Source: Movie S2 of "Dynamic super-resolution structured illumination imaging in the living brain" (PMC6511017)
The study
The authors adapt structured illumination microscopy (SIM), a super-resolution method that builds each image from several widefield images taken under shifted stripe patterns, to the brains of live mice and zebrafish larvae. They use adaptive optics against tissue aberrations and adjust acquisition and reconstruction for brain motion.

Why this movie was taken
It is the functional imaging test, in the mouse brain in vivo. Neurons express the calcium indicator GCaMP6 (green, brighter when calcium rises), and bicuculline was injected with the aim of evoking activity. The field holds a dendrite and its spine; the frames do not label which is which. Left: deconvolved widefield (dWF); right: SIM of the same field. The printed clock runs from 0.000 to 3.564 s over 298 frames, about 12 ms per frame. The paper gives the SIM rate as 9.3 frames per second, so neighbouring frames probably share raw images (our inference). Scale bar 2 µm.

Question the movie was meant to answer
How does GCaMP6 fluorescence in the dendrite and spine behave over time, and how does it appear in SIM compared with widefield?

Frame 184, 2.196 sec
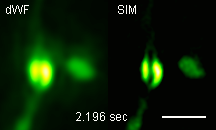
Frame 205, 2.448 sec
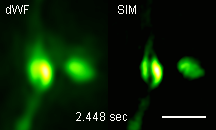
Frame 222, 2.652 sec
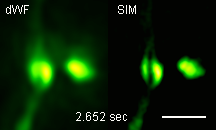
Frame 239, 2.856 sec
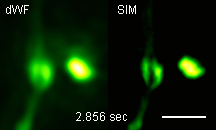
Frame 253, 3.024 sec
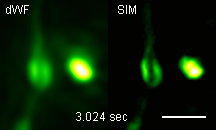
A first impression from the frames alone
The large calcium signals run in sequence: the body's rise begins as the swelling's wanes. Seen: the swelling is brightest at about 2.2-2.34 s while the body stays near its earlier level. The body then climbs for about 0.6 s to a peak near 2.95 s as the swelling falls back. dWF and SIM agree. Known: a back-propagating or dendritic spike should raise calcium in a dendrite and its spine nearly together, while synaptic NMDA receptor entry can be confined to the spine. Inference: the body may have received its own delayed or repeated input, or the two may be different neurites driven in turn during network activity. If they are parent dendrite and spine, spine-specific entry after dendritic activity has begun to clear would be notable. The order occurs clearly only once, and refocusing may contribute.

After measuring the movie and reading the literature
Two neighbouring neurites light up in turn
In one recording from a living mouse brain given a drug meant to excite neurons, a swelling on a thin nerve fibre and a separate spot beside it brightened one after the other, once; the authors already plot this, and the movie's clock appears to run about three times too fast.

Some tests this finding needs cannot be run. There is no calcium-insensitive label, no z-stack and only one large event in one pair of structures, in the only calcium movie. The cause and the identity of the two structures therefore stay open.

What is seen is clear. A swelling on a thin neurite peaked at frame 193-194 and a compact body beside it at 245-246. The body began to rise at about the swelling's peak. The order survives five of five ways of converting the colour scale to intensity, although amplitudes do not. Widefield and SIM agree but share raw images.

Could focus do this? When the body is artificially blurred until its peak halves, the signal summed over a wide circle changes only 1.22-fold; the real change is 2.65-fold. The field hardly shifts rigidly. Against this, the body narrows, its centre moves by several pixels and the two signals see-saw slowly. Uneven calcium inside the body could explain that, but some refocusing cannot be excluded.

The printed clock is very probably wrong. Noise becomes independent after about three movie frames in four of four SIM background patches. With 27 raw images per SIM frame at 9.3 Hz, each movie frame then stands for about 36 ms, and four peaks fall close to those in Fig. S8C. The delay between peaks is about 1.9 s, not 0.6 s. That explanation of the mismatch is our inference.

What are they? The movie caption says dendrite and spine; the figure caption for the same data says putative axon and bouton. A neck as bright as the process is absent, but SIM is clipped to the display floor in the gap, so a dim one would be missed. Two neurites active in turn is the simplest account, about 50%. Bouton-specific calcium on one axon is a known alternative, about 25%. Delayed spine-specific entry has about 10%. Smaller peaks show no regular delay, so neither coupling nor fixed sequence is established.

The sequence is already in the source paper: in Fig. S8C both swelling regions peak near 7 s and both body regions near 9 s. The text passage on the experiment does not discuss the order. Nothing about the order is left as new. What remains useful is practical: anyone reusing this movie should check its clock and its caption against Fig. S8.

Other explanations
1. Same axon, bouton-specific calcium (about 25%). For: Fig. S8 caption; bouton-specific transients on one axon are published (PMC12488484). Against: no neck as bright as the process, but a dim or out-of-plane one is possible.

2. Dendrite and spine with later spine-specific entry (about 10%). For: movie caption. Against: Fig. S8 caption; beaded thin process; no bright neck. No test here separates it from rival 1.

3. Focus or motion makes much of the sequence (about 10%). For: body area, width and centroid change, anticorrelated slow residuals, upper-process brightening. Against: blur control and small rigid shift.

4. Display or clipping artefact, or another cause (about 5%). Against display: order survives 5 of 5 conversions.

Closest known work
- PMC6511017 (source, opened): nearest. Same recording; sequence plotted in Fig. S8C. Nothing about the order is left as new; only the clock and caption mismatch are ours.
- PMC12488484 (opened, passages): GCaMP6s boutons on one axon share most transients, some are bouton-specific. Differs: striatum, learning, many events.
- PMC10809036 (opened, passages): single-cell recruitment in PTZ seizures, search windows 1.5-5 s. Differs: somata; windows are method settings, not measured delays of neurites.
- PMC5879108 (opened, passages): review citing variable timing of seizure recruitment (Wenzel 2017, not opened). Differs: cell populations.
- PMC6664352 (opened, passages): GCaMP6s single-spike decay 550 ms; >10-fold bouton variability. Differs: no such sequence.
- PMC8060029 (opened, passages): GCaMP6 spike-fluorescence calibration; no number used.
- PMC5792425 (not opened; abstract opening): bouton calcium correlations after enucleation.

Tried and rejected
- Early co-activity as evidence of one cell: raw correlation 0.89 in frames 1-150, but frame-to-frame changes 0.36, inside the shifted range (upper 95% 0.42).
- A fixed delay: swelling peaks at 52, 83, 193, 277, body at 76, 150, 245; the gaps do not match, which counts against a regular sequence.
- 'No neck in SIM' as strong evidence: withdrawn, because the gap is clipped to the floor.
- 'Small' body shape changes: withdrawn.
- Refocus as sole cause: unlikely after the blur control.
- Printed clock as true time: rejected. The body's late fall has tau 19.3 frames, 0.23 s printed or 0.69 s corrected; the latter is nearer the 550 ms GCaMP6s decay.
- Movie S1 as control: unsuitable.

